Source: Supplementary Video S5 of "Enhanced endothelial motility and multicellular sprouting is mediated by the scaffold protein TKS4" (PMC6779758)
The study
The authors silence or knock out Tks4, a scaffold protein that organises the cytoskeleton of lamellipodia and podosomes, and use time-lapse imaging to test its role in cell movement, mainly in human endothelial cells on flat surfaces and in 3D matrix.

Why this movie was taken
It is a comparison with another cell type. Primary mouse bone marrow-derived macrophages, wild type (left, "WT") or from the Tks4-knockout 'nee' strain (right, "Tks4-KO"), were seeded inside collagen I gel (2.2 mg/ml) in medium with serum and MCSF. Phase contrast, 10x objective, no fluorescent marker; cells lie at different depths, so some are out of focus. The methods give one image every 10 min, and the caption gives about 24 h; the printed clock runs from 0 h to 23 h. Scale bar 100 µm. The frame labels give genotype only; the cell type comes from the caption and file order.

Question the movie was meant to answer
How do macrophages with and without Tks4 move within a 3D collagen gel, and does their motility differ?

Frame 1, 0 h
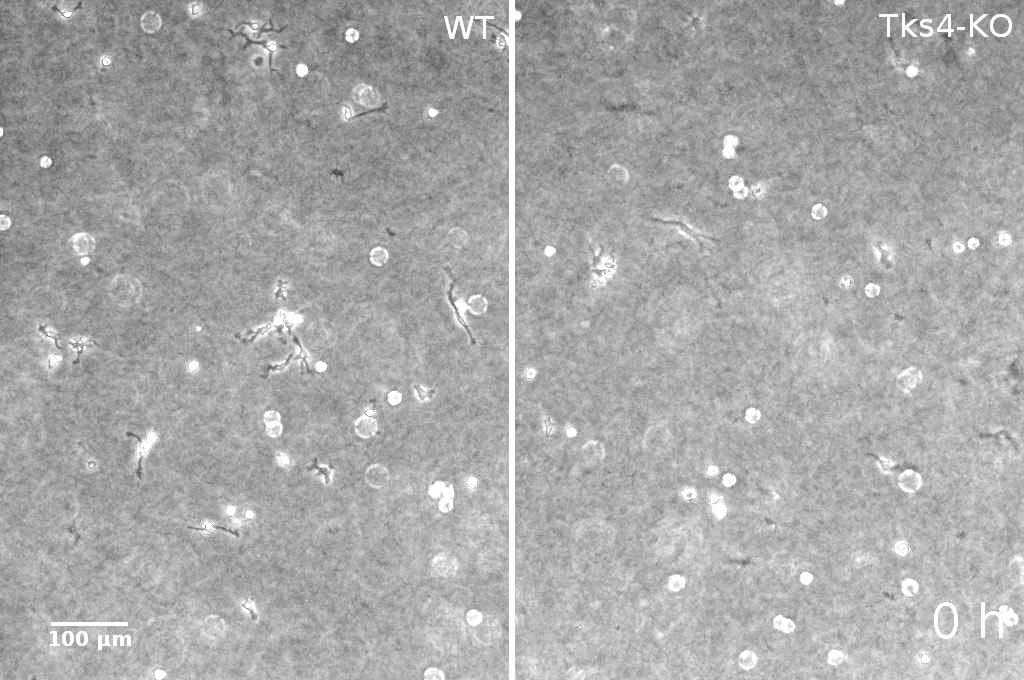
Bone marrow-derived macrophages are suspended in a mesh of collagen I fibres, with MCSF supporting their survival and motility. To move, a macrophage extends actin-driven protrusions between the fibres, then uses grip and actomyosin contraction to bring its body and nucleus through the pores. In other work, macrophages cross porous fibrillar collagen largely in an amoeboid way, while denser matrices call for podosome-type structures and proteolysis. Tks4 is a Src-substrate scaffold that helps assemble podosomes and organise lamellipodial actin, so the knockout tests whether movement through this gel needs it.

At 0 h both populations are mixed. Many cells are still round and refractile, singly or in small clumps, and so have little visible engagement with the matrix; some may be dead or dying, which phase contrast alone cannot settle. Others have already polarised, so spreading began before the clock started. Among wild-type cells, several are spindle-shaped or branched, including a central group with arms tens of micrometres long. Knockout cells can also elongate and ruffle, so Tks4 is not strictly required for protrusion. Fewer knockout cells look extended here, but with one field each and many cells out of focus, that may be sampling. Shape suggests readiness to move; motility itself cannot be judged yet.

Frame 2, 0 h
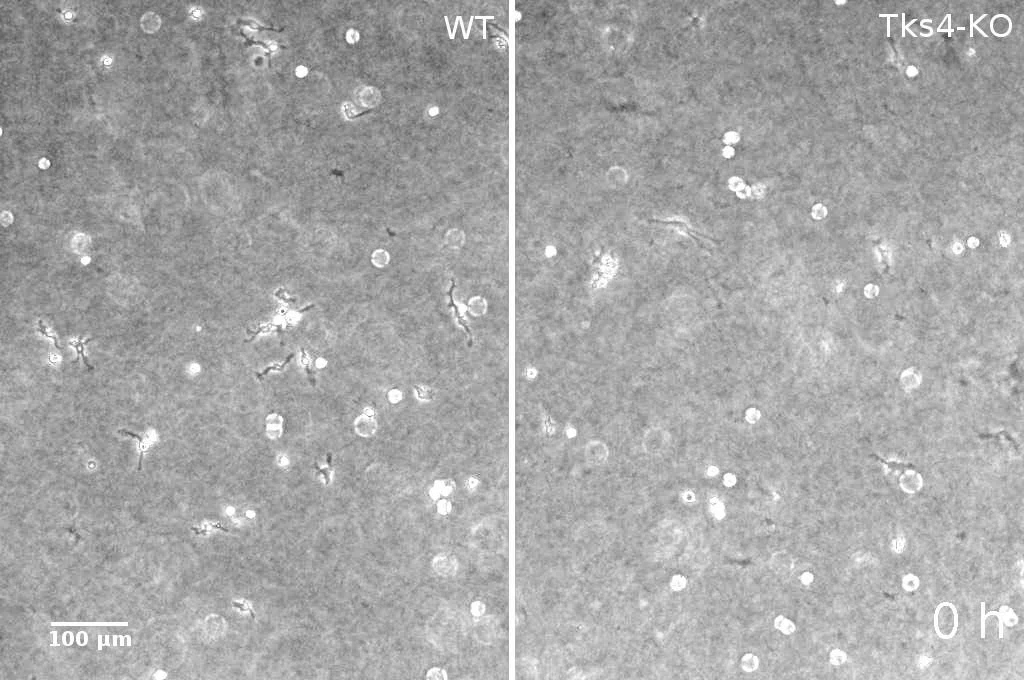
Within this first hour, the polarised wild-type macrophages are reshaping their protrusions faster than they move their bodies. In the central group, one branched outline has resolved into a separate spindle-shaped cell and a neighbour beside a round cell, so its arms probably belonged to more than one macrophage. A bipolar cell lower down has shortened from roughly 65 to 45 µm and become crooked, while a star-shaped cell has redirected its arms and lengthened one. Such turnover suggests repeated probing: actin polymerisation pushes arms into the pores, and those failing to hold are probably withdrawn by actomyosin.

Knockout cells also remodel: one next to a round cell shows a longer process, and the ruffled cell has changed outline, so protrusions still turn over without Tks4. Round cells of both genotypes hardly shift, which argues against gel drift causing these changes. Net migration, and any difference in speed, cannot yet be judged.

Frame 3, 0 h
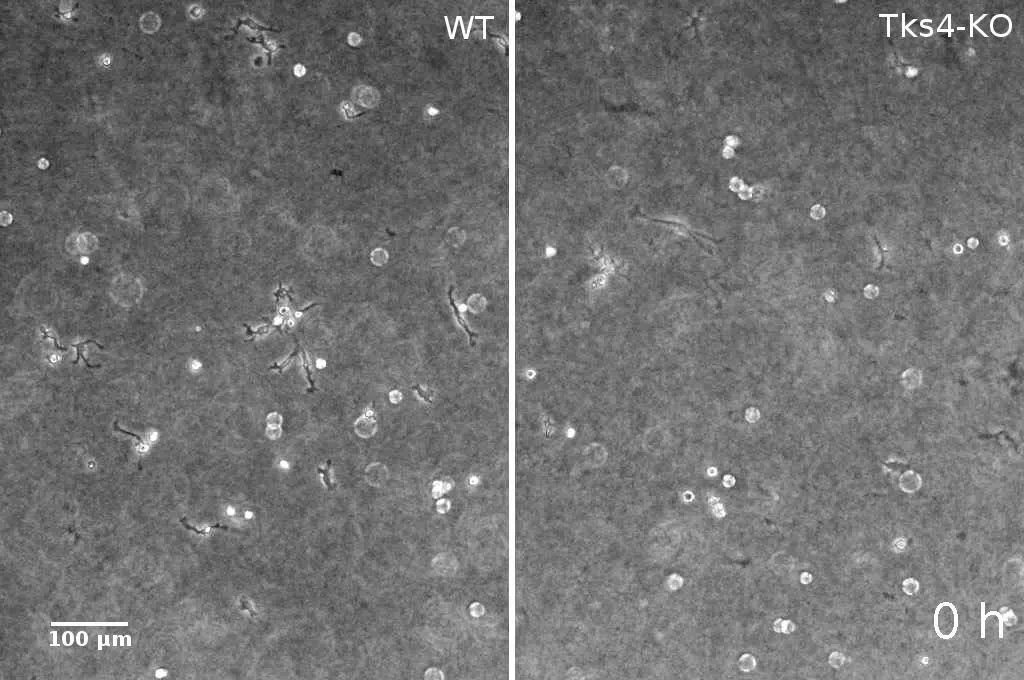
Wild-type macrophages are now committing to some protrusions and withdrawing others, and at least one shows a small body displacement. Below the central group, the spindle-shaped cell has shifted about 15 µm toward its neighbour, while that neighbour has lengthened to roughly 55-60 µm, so the two now converge at one end. Whether they touch or only overlap in depth is unclear. To their left, a cell beside two round cells has stretched out an arm, and another has largely lost its downward process but kept the opposite one. This probably reflects actin-driven extension where an arm gains purchase, with contraction clearing the rest.

Knockout macrophages do the same: the ruffled cell now radiates fine branches, the long bipolar cell has extended one tip by about 15 µm, and the cell beside a round neighbour has shortened. A slight focus change may exaggerate the fine detail. Most round cells of both genotypes stay put, so a motility difference is still unproven.

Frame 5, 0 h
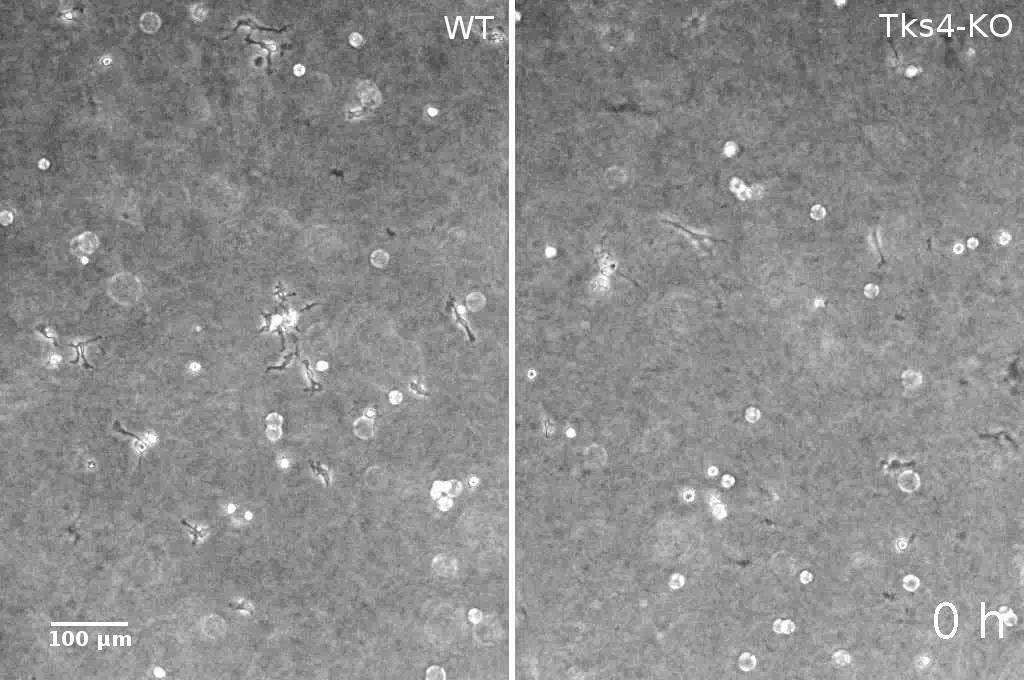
Macrophages of both genotypes are now mostly withdrawing arms and repolarising, with little body travel. Beside the two round wild-type cells, a macrophage loses the arm pointing toward them first, then shortens from about 60 to 35 µm into a compact, several-armed form, its body shifting roughly 15 µm the opposite way. This order fits one adhesion site releasing and actomyosin pulling the body toward the remaining anchor. A nearby cell forks before settling on an oblique axis, and the central cluster draws in its left arm while a process reaches down toward the converging pair.

Without Tks4, the long bipolar cell pulls in one end by 30-40 µm, mostly late in the interval, so rapid retraction does not need the scaffold. The ruffled knockout cell extends a thin new process. One small refractile knockout cell shifts about 15 µm while similar neighbours stay put, possibly amoeboid movement or passive displacement by an unseen cell. These are short excursions, so persistence cannot yet be compared.

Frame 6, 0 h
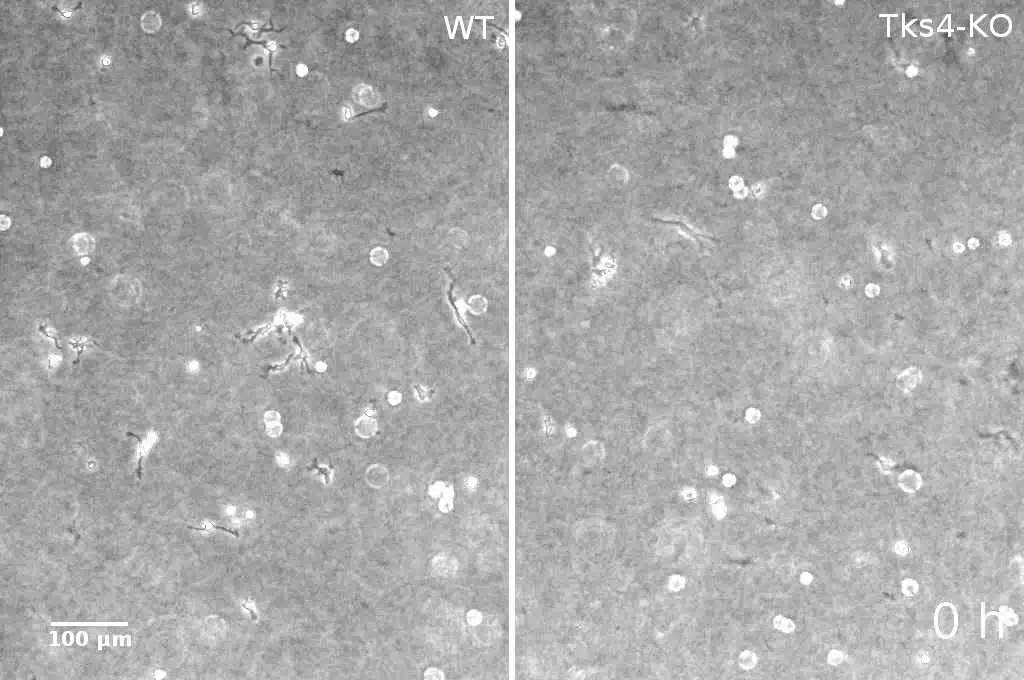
Nothing new about the macrophages can be read at this moment, because this image is the first image of the recording shown again. In both genotypes every arm, clump and small refractile cell sits where it was at the start. Living macrophages in this gel do not do that: their outlines normally change visibly within ten minutes, and so many cells could not all return to an earlier shape and place together.

The apparent re-extension of the cell beside the two small round cells, the longer arms elsewhere in the wild type, the shorter knockout processes and the jump of the small refractile knockout cell are therefore not events. The last real state is the one before: in the wild type a converging pair and a compact, several-armed cell; without Tks4, a long bipolar cell with one end drawn in, a ruffled cell with a thin new process and a small refractile cell displaced by about 15 µm. No renewed extension and no genotype difference can be inferred here.

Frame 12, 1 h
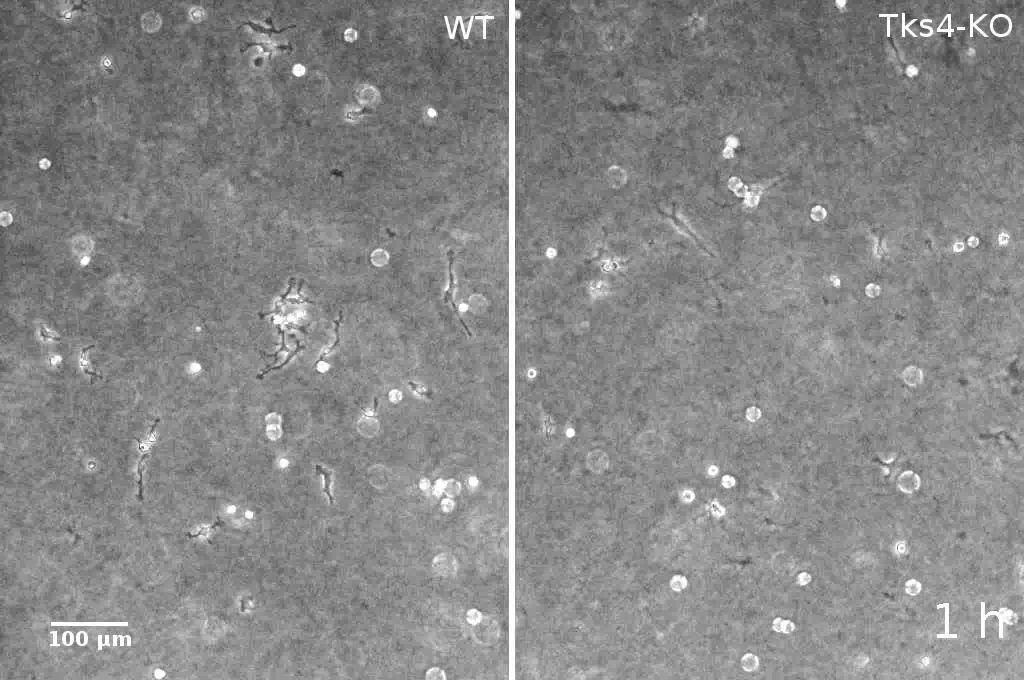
Wild-type macrophages are starting to turn probing into displacement. One partner of the converging pair first draws in beside the small round cell and puts out several short arms, then stretches past it into a spindle about 70 µm long, with its body shifted some 40-45 µm. The pair was therefore only in transient contact or overlap, not fused. Probably the leading arm gripped collagen while contraction released the rear. Elsewhere, a branched outline straightens into a spindle over 100 µm long. The macrophage beside the two small round cells, which had shortened within about twenty minutes, stays compact for most of the interval and re-extends only near the end, so retraction is quicker than rebuilding polarity.

Without Tks4, a refractile cell at the upper clump spreads a tapered protrusion early in the interval and keeps it, showing that even initial engagement with the matrix does not strictly need the scaffold. The long bipolar cell straightens to about 95 µm, and the ruffled one resolves into two bodies, either separate cells or one stretched cell. Most round knockout cells stay put, but Tks4 dependence remains unproven.

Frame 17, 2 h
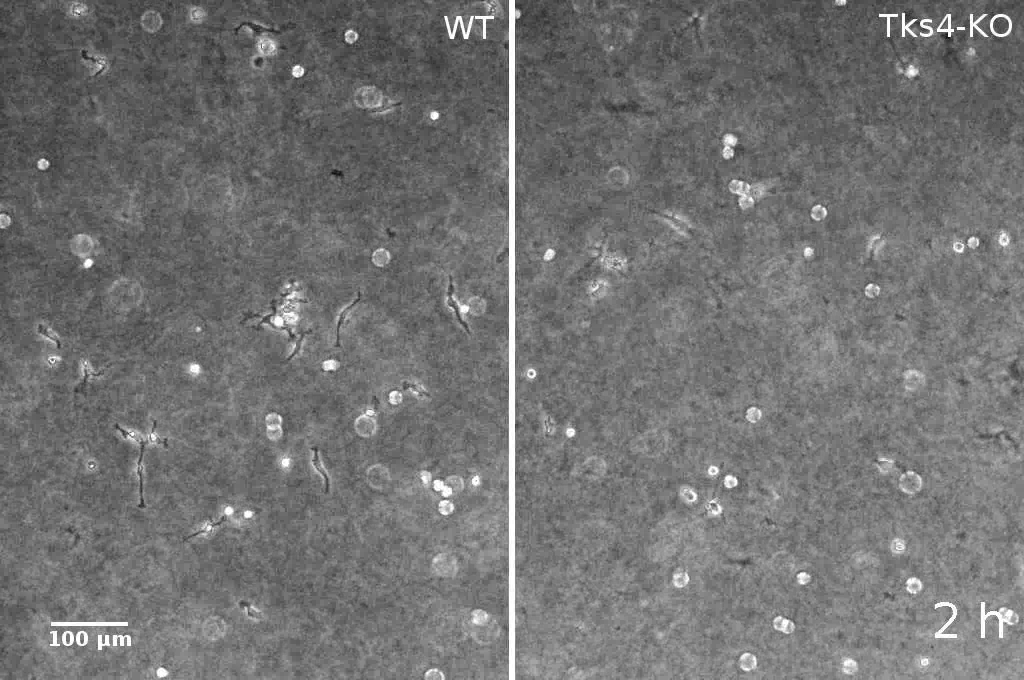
Some wild-type macrophages now sustain movement along one axis. The partner that broke from the converging pair keeps going the same way, shifting about 35 µm at a length near 70 µm and leaving the small round cell behind. Another creeps about 30 µm past a large round cell near the top while stretching out, so extension and rear release are probably coupled. Others still probe: the long spindle forks at its upper end while its lower arm holds, though two bright bodies suggest a second, overlapping cell. In the central group, a lower arm lengthens, then collapses within the last ten minutes. The small round cell left behind becomes a doublet, by division, deformation or an emerging neighbour.

The clearest knockout traveller is a small refractile cell that moves about 50 µm stepwise while its neighbours stay put. This argues against drift and supports the earlier guess of amoeboid motion, although its exact cell type is uncertain. The long bipolar knockout cell mainly shortens toward one end. Tks4 loss therefore does not abolish displacement.

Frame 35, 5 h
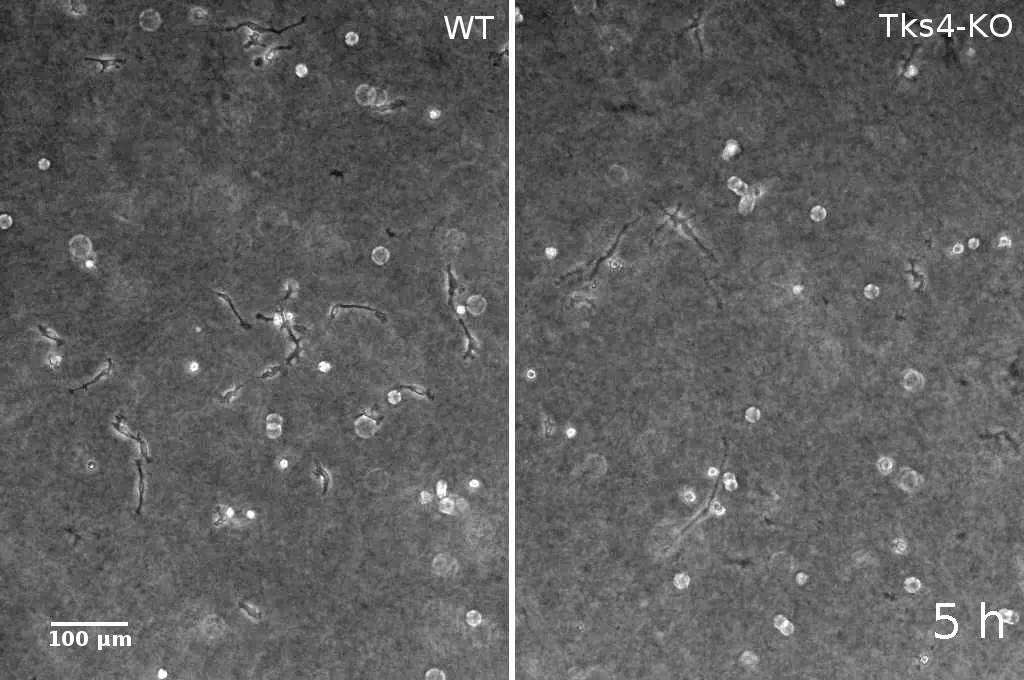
Macrophages of both genotypes now migrate over tens of micrometres, but often turn back. The wild-type central group is dispersing: a spindle separates below it, and later another cell emerges on the opposite flank and elongates, so it was several cells. The former converging partner abandons its run: it rounds up briefly, moves back about 75 µm the way it came, then climbs again and ends as a bipolar cell at right angles to its old axis, only some 15-20 µm from where the interval began. Probably a new front takes over once the old one loses grip. The forked long spindle separates into two elongated cells, confirming the suspected overlap.

Without Tks4, the long bipolar cell makes a similar excursion of about 75 µm and returns, while the ruffled one stretches past 100 µm toward it. Among the small round knockout cells, a spindle appears, roughly 160 µm long if it is one cell. The early scarcity of elongated knockout cells therefore looks more like sampling or delayed spreading than inability. Many round cells of both genotypes stay put, so displacement reflects active migration.

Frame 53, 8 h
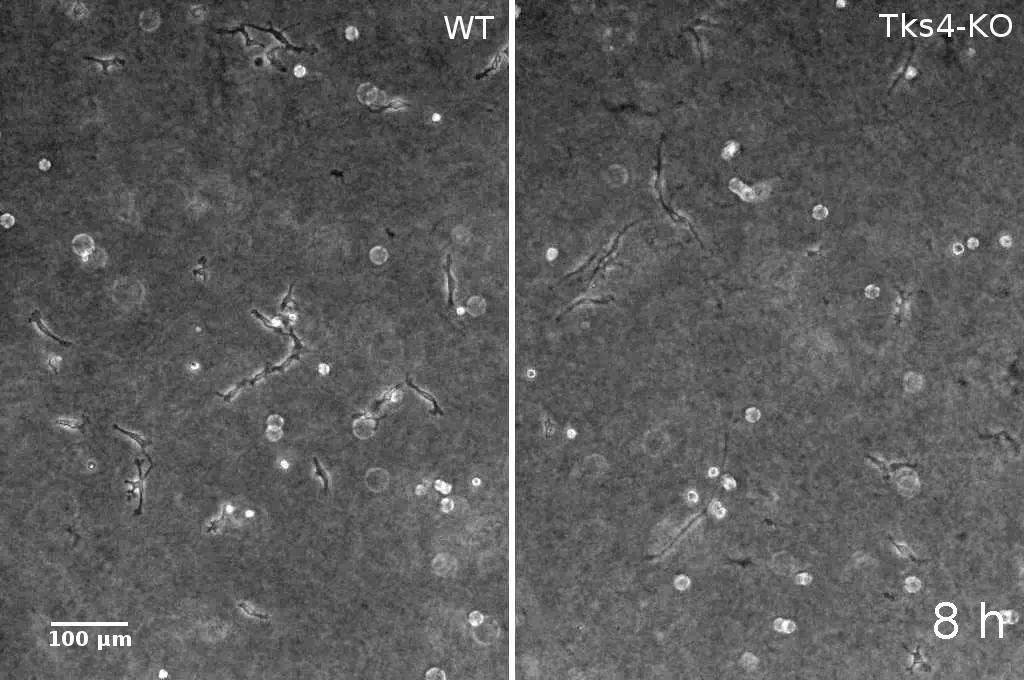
Knockout macrophages are now engaging the collagen in greater numbers. Two lower cells that had been round since 0 h become elongated or branched, supporting delayed spreading over inability. A third, beside a large round cell, had an arm at 0 h, was round at 5 h and is elongated again, so its rounding was a reversible pause. Rounded morphology therefore did not necessarily mean death, at least for these cells. Probably integrin-dependent grip stabilises actin-driven arms without requiring Tks4. The long bipolar knockout cell draws into a compact star, then re-extends on a steeper axis to an outline about 150 µm long, possibly two overlapping cells; the ruffled cell stays stretched.

Wild-type macrophages keep migrating and meeting. On the right, the lower of two cells beside the large round cell first stretches away while its trailing end lingers, then releases it and apparently travels about 90 µm to a neighbour, although identities blur as they meet. This fits front extension followed by contractile rear release. Cells around the central group repeatedly link end to end and part; one compact cell finishes well outside it. Both genotypes remodel and relocate, but these single fields cannot establish equal speeds.

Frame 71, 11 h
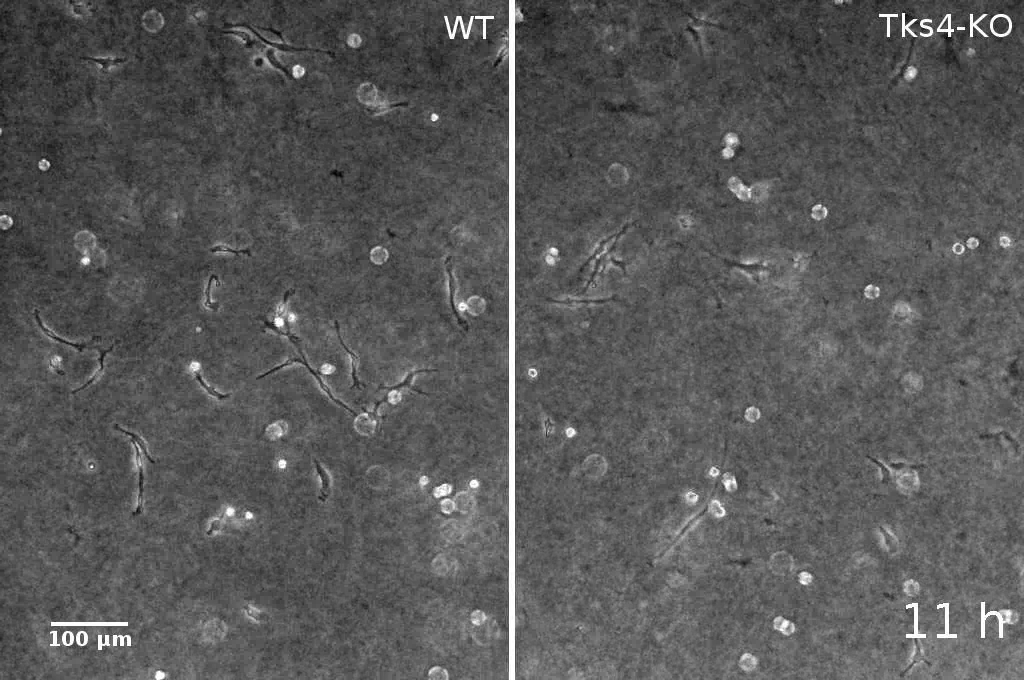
A knockout macrophage makes one of the longest runs so far, so loss of Tks4 does not prevent travel here. The outline that had reached about 150 µm loses its upper arm and splits into two cells. One stays behind and rounds up; the other advances its opposite end over about three hours, carrying its body roughly 90 µm, or up to 130 µm if measured from the whole earlier outline, and finishes shorter and nearly at right angles to the old axis. The earlier length was therefore partly overlap. Lasting front adhesion with contractile rear release probably drives the run. Other knockout cells lose ground: one newly extended cell now looks round and blurred, by retraction or a change of depth.

Wild-type macrophages in the central group keep linking and parting. One stretches to about 100 µm, shortens by nearly half within half an hour, then extends downward. At left, another travels about 75-90 µm to meet a lengthening neighbour. Above the group, a compact cell elongates, then two cells separate. Overlap is more likely than division because no mitotic rounding is evident, though it could have been missed. Both genotypes move; equal speed remains unproven.

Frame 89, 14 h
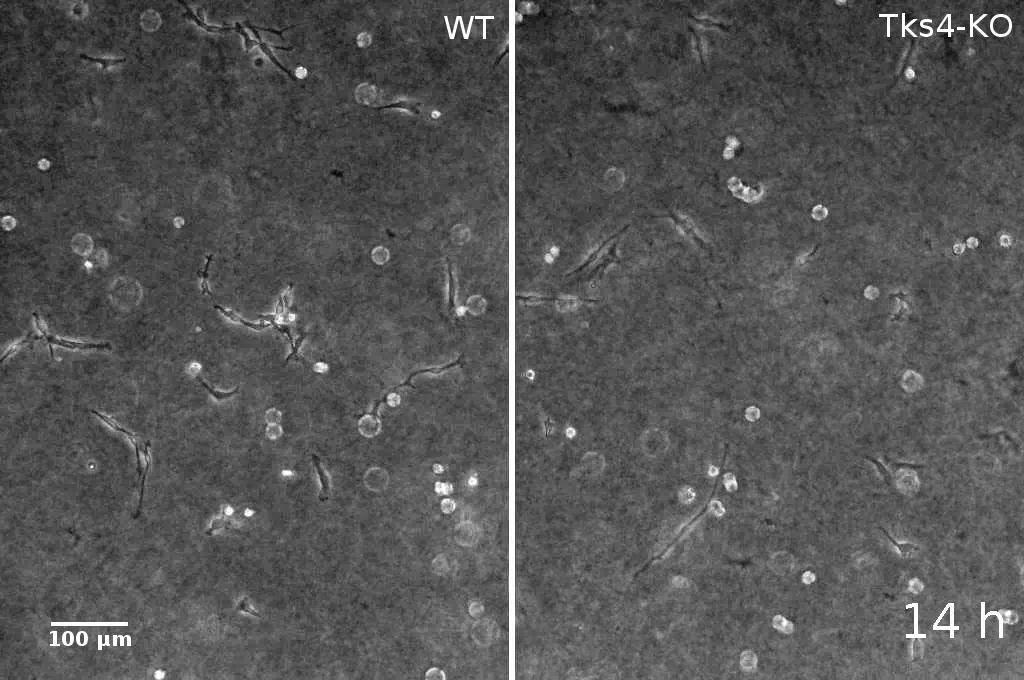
Both genotypes keep cycling between anchoring and release, and the knockout run turns out to be a round trip. The travelling knockout cell moves back about 100-110 µm within roughly the first hour and a half, meets the rounded cell it had left, and a single spindle then lies close to where the run began and turns on the spot; which of the two cells it is, or whether both overlap, is unclear. Sustained travel without Tks4 is thus possible but gained no net ground. A blurred round knockout cell re-extends into a branched one, and an oval cell lower down becomes a thin spindle, so rounding can be reversible without Tks4, though depth changes may contribute. The small roaming cell, probably the refractile one seen from the start, alternates between round and elongated, as a macrophage would.

In the wild-type group, a process reaching about 120-140 µm toward a large round cell holds for roughly two hours, then disappears within about half an hour. Slow extension followed by quick collapse suggests adhesion loss with actomyosin retraction. A spindle to the right climbs about 30 µm, then vanishes as the group grows more arms; it probably joined, or left focus. Nothing here shows that Tks4 loss stops movement, but speeds need tracking.

